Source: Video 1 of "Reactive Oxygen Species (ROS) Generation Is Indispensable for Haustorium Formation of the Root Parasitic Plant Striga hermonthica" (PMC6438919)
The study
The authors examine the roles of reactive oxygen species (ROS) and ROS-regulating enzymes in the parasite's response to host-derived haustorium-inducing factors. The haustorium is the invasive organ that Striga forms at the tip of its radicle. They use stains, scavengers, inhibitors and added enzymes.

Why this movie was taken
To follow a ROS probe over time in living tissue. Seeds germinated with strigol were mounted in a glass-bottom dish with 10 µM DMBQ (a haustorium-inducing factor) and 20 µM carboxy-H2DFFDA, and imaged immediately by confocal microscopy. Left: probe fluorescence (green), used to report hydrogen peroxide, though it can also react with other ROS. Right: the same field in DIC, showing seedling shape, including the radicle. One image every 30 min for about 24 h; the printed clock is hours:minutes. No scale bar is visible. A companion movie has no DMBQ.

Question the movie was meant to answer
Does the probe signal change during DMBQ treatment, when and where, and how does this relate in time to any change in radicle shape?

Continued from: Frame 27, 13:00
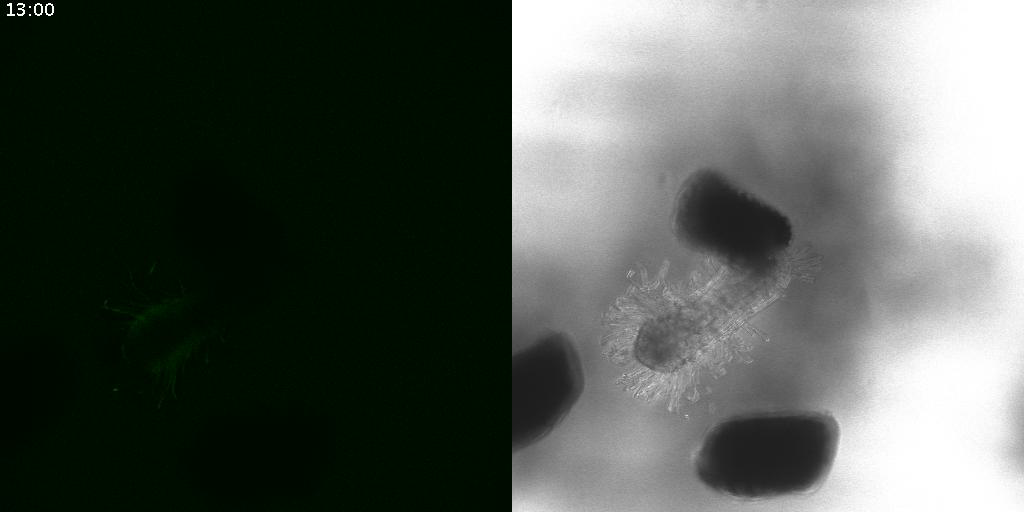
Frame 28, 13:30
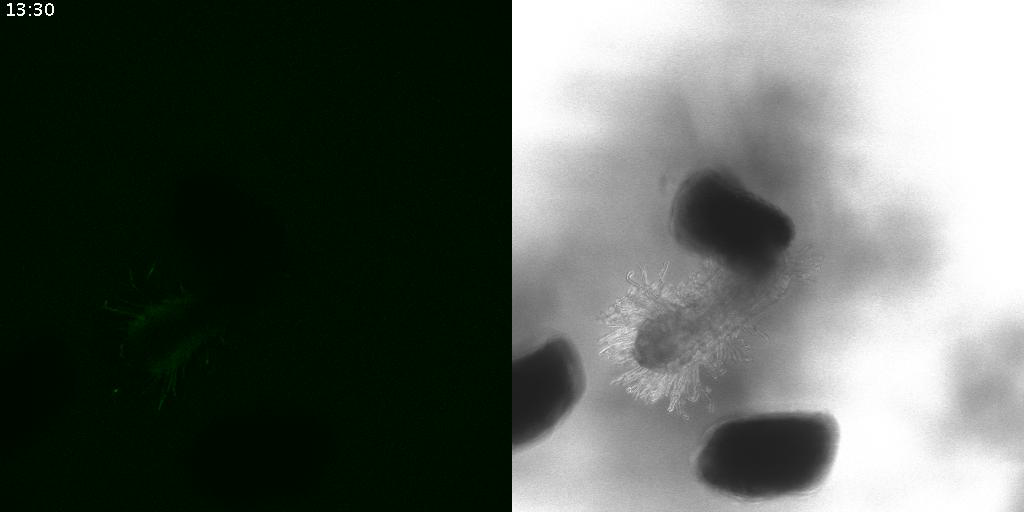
The prehaustorium keeps its form, and its hairs continue to gain oxidised probe. The blunt apex has not advanced. The fringe around the tip looks crisper, and the hairs beside the seed fainter, because the focal plane has shifted, so the apparent extra reach of some hairs facing the apex is not clear growth.

Streaks in the hairs beside the apex and on the seed-side flank persist, one isolated seed-side hair brightens further, and streaks on the opposite flank are clearer and more numerous. The bright point among the outer hairs is brighter again in the same place, so it is a real structure, probably a hair tip. A second spot is emerging at the margin of the apex itself. The flank bands gain only slightly, about as much as the medium, around a dark middle.

Hair signal has now persisted and grown since 12:30, after elongation ended. That fits slow oxidation of probe in finished hairs better than a burst driving their outgrowth, although sharper focus could account for part of this half hour's gain.

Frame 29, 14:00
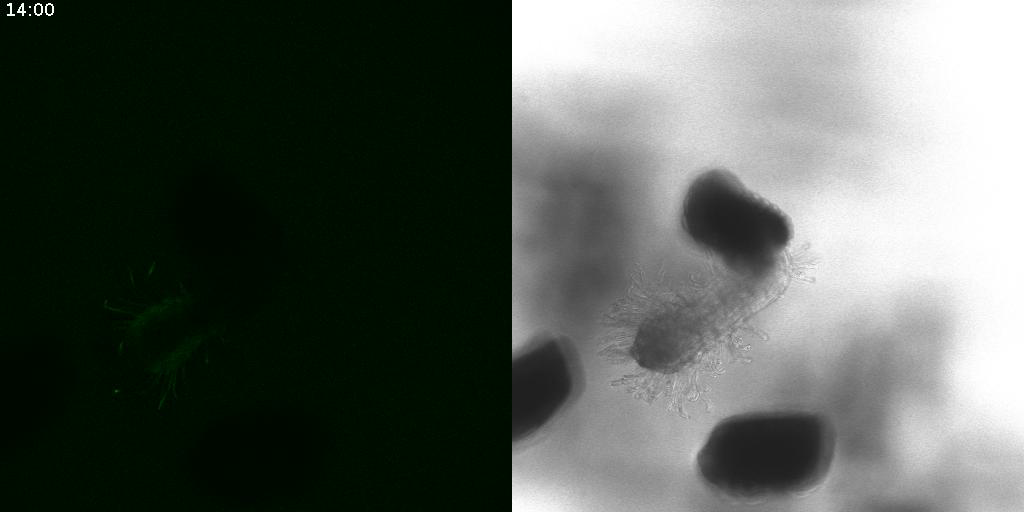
The very tip of the prehaustorium begins to change while its hairs stay as they are. A small dark nub becomes visible at the blunt apex and projects slightly beyond the former outline, and the probe spot at that margin brightens by about half. A few apical cells may be expanding outward, or old root-cap cells may be darkening and lifting away. Shading of the transmitted light and the new focal plane make the darkness hard to judge, but the outline has moved as well. The hairs around the tip look fainter and those beside the seed sharper, yet neither group has measurably changed length.

The streaks beside the apex and on both flanks recur in the same places, and the isolated seed-side hairs are slightly brighter. The point among the outer hairs brightens again. The flank bands remain around a dark middle with no further gain. Oxidised probe is therefore still increasing in a few individual cells, while the outer tissue as a whole pauses, although differences in dye retention could separate them in the same way.

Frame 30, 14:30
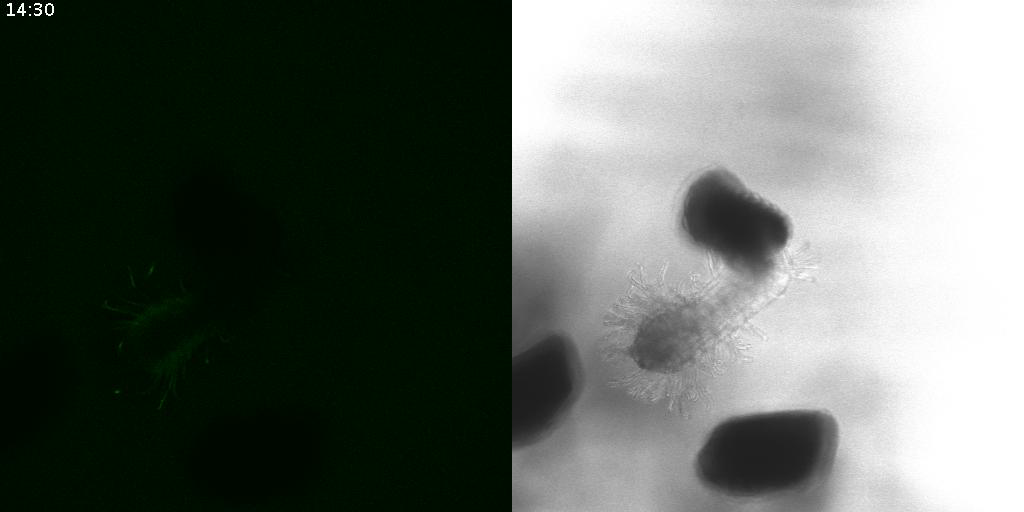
The prehaustorium continues to alter at its apex, and a few hairs gain probe signal while the outer tissue does not. The dark nub at the tip is clearer and stands slightly farther out than at 14:00, with a second darkened patch beside it. Hairs on the seed-side flank stand out much more sharply, but only because an out-of-focus shadow has drifted off them and the focal plane has shifted; they are not measurably longer.

The two isolated seed-side hairs both brighten by about a fifth, and so does the spot at the apical margin, close to the nub. Streaks beside the apex and on both flanks recur in place, and the point beyond the apex persists, slightly dimmer. If the bright points are oxidised probe, it may be concentrated where cytoplasm gathers near a hair's tip. The flank bands are no brighter although the medium is, and the middle stays dark. The rise is therefore in individual cells, which suggests uneven oxidation or retention rather than a general ROS increase in the swollen tissue.

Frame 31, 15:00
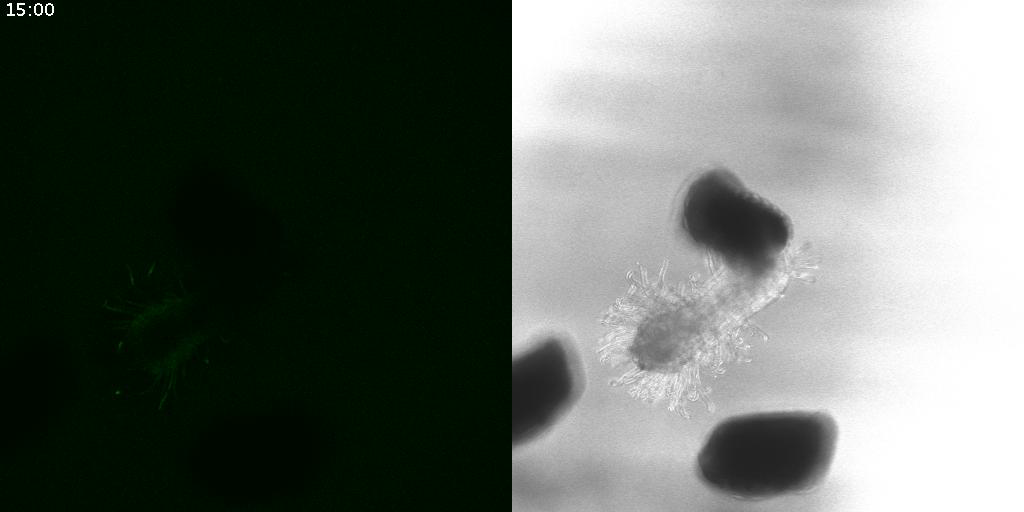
The prehaustorium keeps its form, and its hairs show neither growth nor collapse. The darkened nub at the apex and the patch beside it remain, about as far out as at 14:30 and now seen in clear light, so they are not just a passing shadow. The whole fringe looks brighter and fuller because focus and transmitted light have changed: hairs that can be followed end at about the same distance from the swollen tissue. In this clearer view many hairs are distinct tubes with smooth, rounded ends, some of them curved, so they are probably still turgid about three hours after elongation ended.

The probe signal pauses. One isolated seed-side hair is slightly weaker and its neighbour slightly stronger, the spot at the apical margin is unchanged, and the point beyond the apex is a little brighter. The flank bands still surround a dark middle without gain. Oxidised probe is being retained in this half hour rather than building up, perhaps because production is balanced by leakage or bleaching.

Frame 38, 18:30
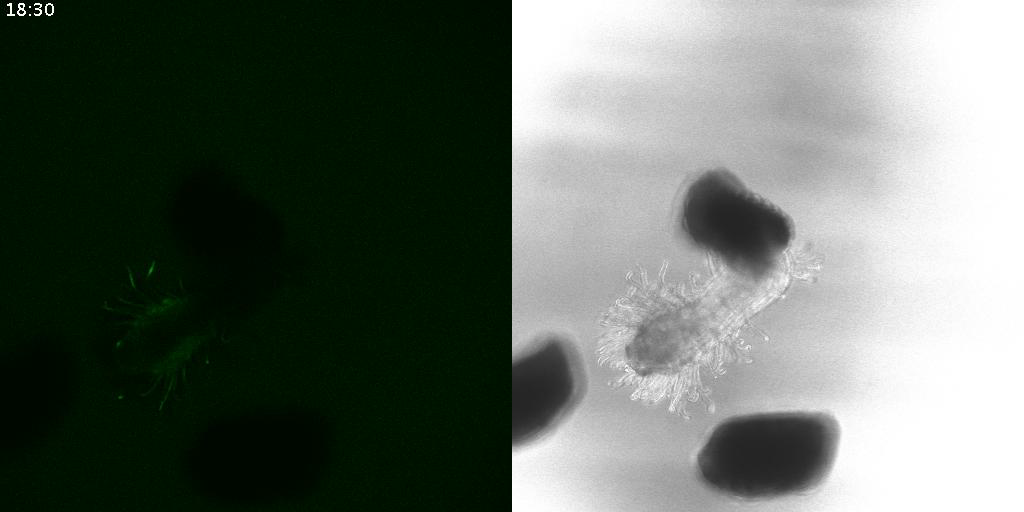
A few fully grown hairs are now accumulating probe signal quickly, while the apex of the prehaustorium slowly bulges. Two isolated hairs on the seed-side flank brighten throughout this interval, one roughly twofold and its neighbour by about two thirds, mostly after 17:00 and mainly in their outer parts. They keep their length and shape, so this gain is not tied to elongation. It fits continuing ROS production in a few finished epidermal cells, though better dye retention or declining redox control in ageing hairs could do the same.

The apical margin creeps outward by a small fraction of a hair's length, and darkened patches there become more distinct. These may be expanding apical cells or browning root-cap cells. The probe spot beside them also strengthens.

The flank bands brighten by about a third around a still-dark middle. However, the surrounding medium brightens by nearly as large a proportion, leaving the seeds as darker silhouettes, so part of the tissue gain may be background from leaked or spontaneously oxidised probe. The two hairs clearly outpace it. Their rise comes hours after outgrowth.

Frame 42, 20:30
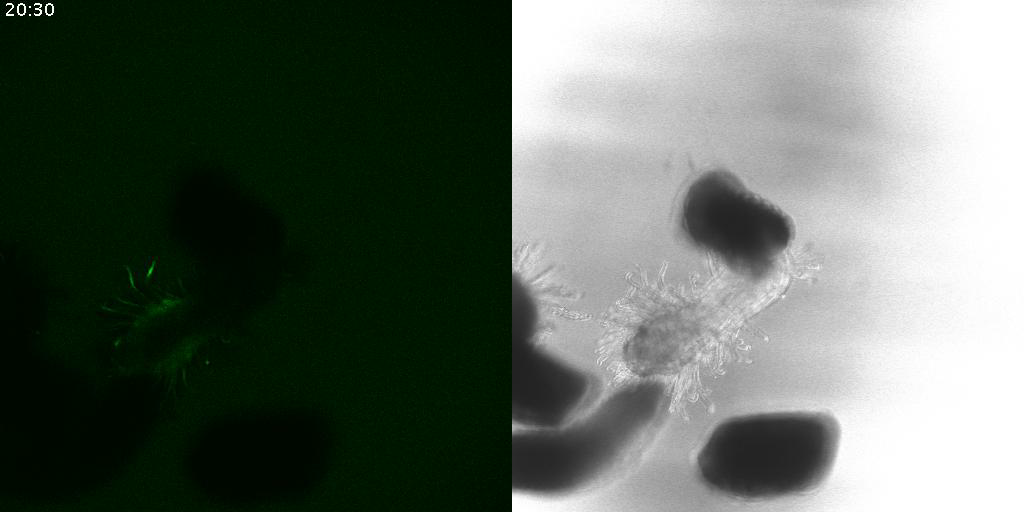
A subset of the prehaustorium's hairs gains more oxidised probe. On the seed-side flank, the two isolated hairs brighten at every time point, by half or more over these two hours; several neighbouring hairs and the outer tissue below them also stand out more. These hairs do not lengthen, so the gain again follows outgrowth by many hours. The medium brightens too, but only by about a sixth, which favours uneven oxidation or dye retention between cells. The apical margin continues to creep outward, with darkened patches along it.

Between 19:30 and 20:00 other bodies slide in abruptly beside the tip. This is displacement, not growth. One bears a fringe of hairs, so it is probably another Striga seedling that has also responded to DMBQ, although its hairs show no clear probe signal. A thick, curved body now covers part of the tip and the flank away from the seed. Signal lost there, including the point beyond the apex, is probably blocked light rather than falling ROS.

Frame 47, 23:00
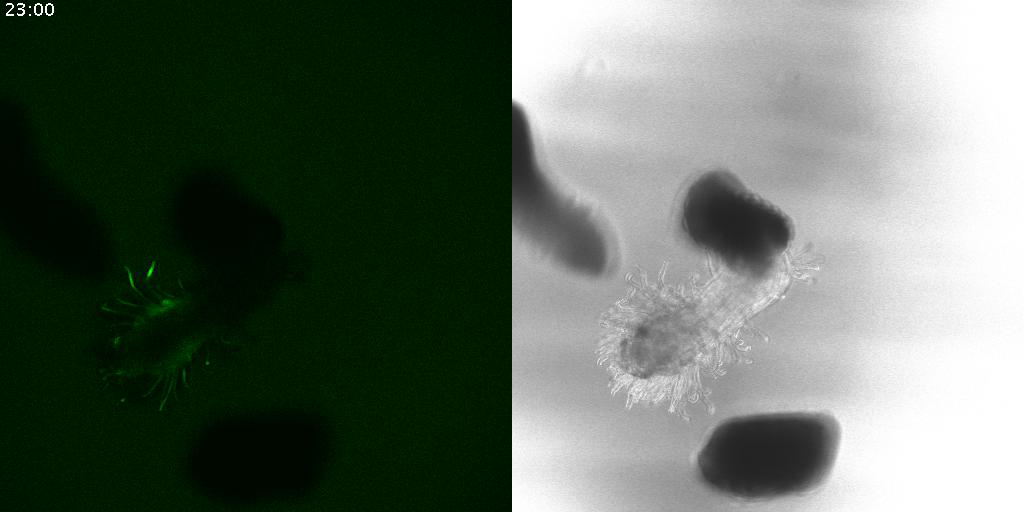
The prehaustorium keeps its hairs, and many of them hold or gain oxidised probe. The two isolated hairs on the seed-side flank brighten without interruption, one by about a third and the other by more than half, while neighbouring hairs and the outer tissue beneath them also strengthen. The medium rises by about a fifth over the same time. None of these hairs lengthens, so this late oxidation remains separate from their outgrowth. The swollen middle stays darker than the medium, probably because thick tissue excludes dye or loses light. The apical margin has crept a little farther outward.

From 21:30 one hair of the neighbouring seedling, at the edge of view, also carries a weak probe streak, so such signal is not peculiar to one individual. The neighbouring bodies move away abruptly between 22:30 and 23:00, and a radicle-like body now lies on the seed side of the tip. The uncovered hairs are intact and carry streaks, and the point beyond the apex returns at about its earlier brightness. This supports the reading that light was blocked rather than ROS falling there. Outer hair cells probably continue to oxidise probe unevenly, but differences in retention or declining redox control remain possible.

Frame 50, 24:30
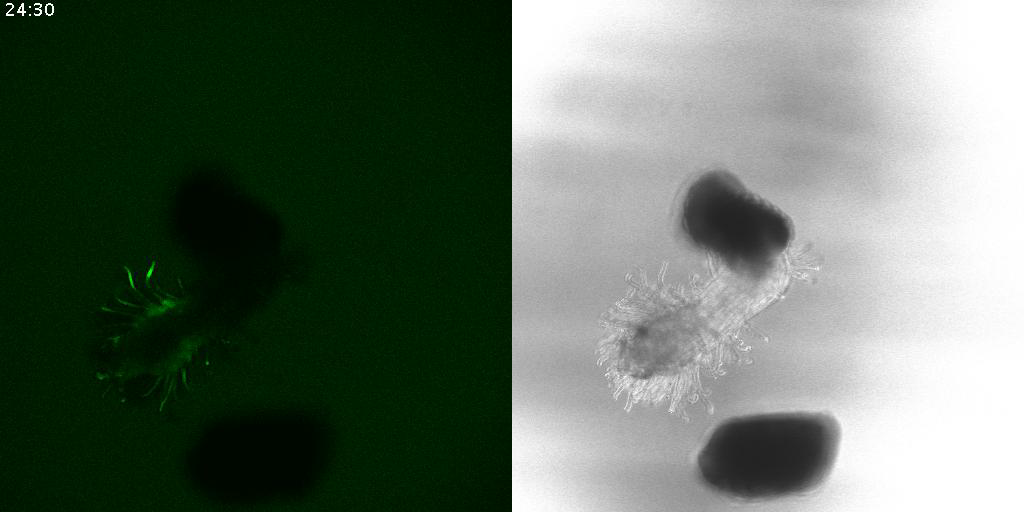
The prehaustorium ends the movie with its hairs unchanged, its apex slightly extended, and oxidised probe concentrated in a subset of its hairs. The two isolated seed-side hairs are still brightening, one by more than a quarter since 23:00 and the other, close to the top of the display range, by less. Other hairs and short hair bases beside the apex also gain, while the medium rises by about a tenth. The outer tissue strengthens on the seed-side flank and the swollen middle stays dark. The radicle-like neighbour is gone by 23:30 without an obvious response in the nearby hairs.

Across the day, shape change began by about 2 to 4 h and most hairs stopped lengthening between about 09:30 and 12:00. Weak flank signal began near 07:30, during late hair growth, and the strong rise in single hairs came after 13:00 and chiefly after 17:00. From about 14:00 the apical margin crept outward by roughly a third of a hair's length. The late hair signal cannot have driven outgrowth and probably reflects cumulative oxidation, though dye retention or redox control could contribute; early low-level or apoplastic ROS remain possible. Without DMBQ, radicles in the companion movie kept elongating and stayed hairless, with only faint signal.

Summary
A Striga radicle uses host-derived quinones as a cue to stop growing forward and build an attachment organ. DMBQ replaces the host here, so the organ remains a prehaustorium. The radicle kept its tapered tip for the first hour, when small mid-flank projections appeared. By about 03:30 its apex had nearly stopped advancing; the tissue behind it widened, probably by radial cell expansion, and epidermal cells bulged near the tip. These became haustorial hairs by 05:30 and a dense brush by 08:00. Most hairs stopped lengthening between about 09:30 and 12:00. From about 14:00 the apex darkened in patches and crept outward by roughly a third of a hair's length.

A weak probe spot at the apex appeared at 03:30, peaked at 06:30 and faded by 09:00. Two faint bands arose along the flanks of the swollen zone from about 07:30 and grew steadily until 13:30. A few hairs brightened from about 13:00, and two seed-side hairs strongly after 17:00, up to the end at 24:30.

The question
The movie answers partly. Probe signal did change: absent from the changing cells when hairs first formed, weak in outer tissue during late hair growth, and strongest in a subset of finished hairs. The strong rise followed outgrowth by hours and cannot have caused it. Early low-level or apoplastic ROS remain possible, and other work with inhibitors supports a need for NADPH oxidase and peroxide (PMC6726735).

In the companion movie without DMBQ, radicles kept elongating and grew no haustorial hairs, which ties the shape change to DMBQ. Its medium stayed dark and its older tissue gained only a faint signal at its margins, but a tip showed a similar apical spot, at its brightest at 04:00. That spot is therefore not specific to DMBQ. With no hairs there, hair signal has no direct control. The DMBQ medium brightened about fourfold; quinone cycling can generate peroxide outside cells (PMC5597120), and a chemical can oxidise a related probe without cells (PMC4893053). Slow dye loading, focus shifts and single seedlings limit the reading, and the probe is not specific for peroxide.

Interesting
First, neighbouring hairs of similar form differed greatly in probe signal, and the two brightest ended nearly eight and more than six times above the medium. Their redox state or age may differ, or only their dye retention. I am confident of the difference but not its cause. A ratiometric peroxide sensor, or an oxidation-insensitive esterase dye loaded alongside the probe, would separate these.

Second, hairs stopped elongating within 12 hours and kept their shape for another 12 without a host, yet the apex began to bulge, darken and gain a probe spot about two hours after the hairs stopped. Apical cells may resume growth, or root-cap cells may be dying. The movement is fairly clear, its meaning is not. A viability stain and a membrane marker at the apex would test it.

Third, hairs were densest around the tip, but one stub beside the seed also lengthened in the first hours, so competence may be graded along the radicle rather than limited to young epidermis. Some basal projections may be ordinary root hairs. Tracking cells marked before treatment, with and without DMBQ, would test it.

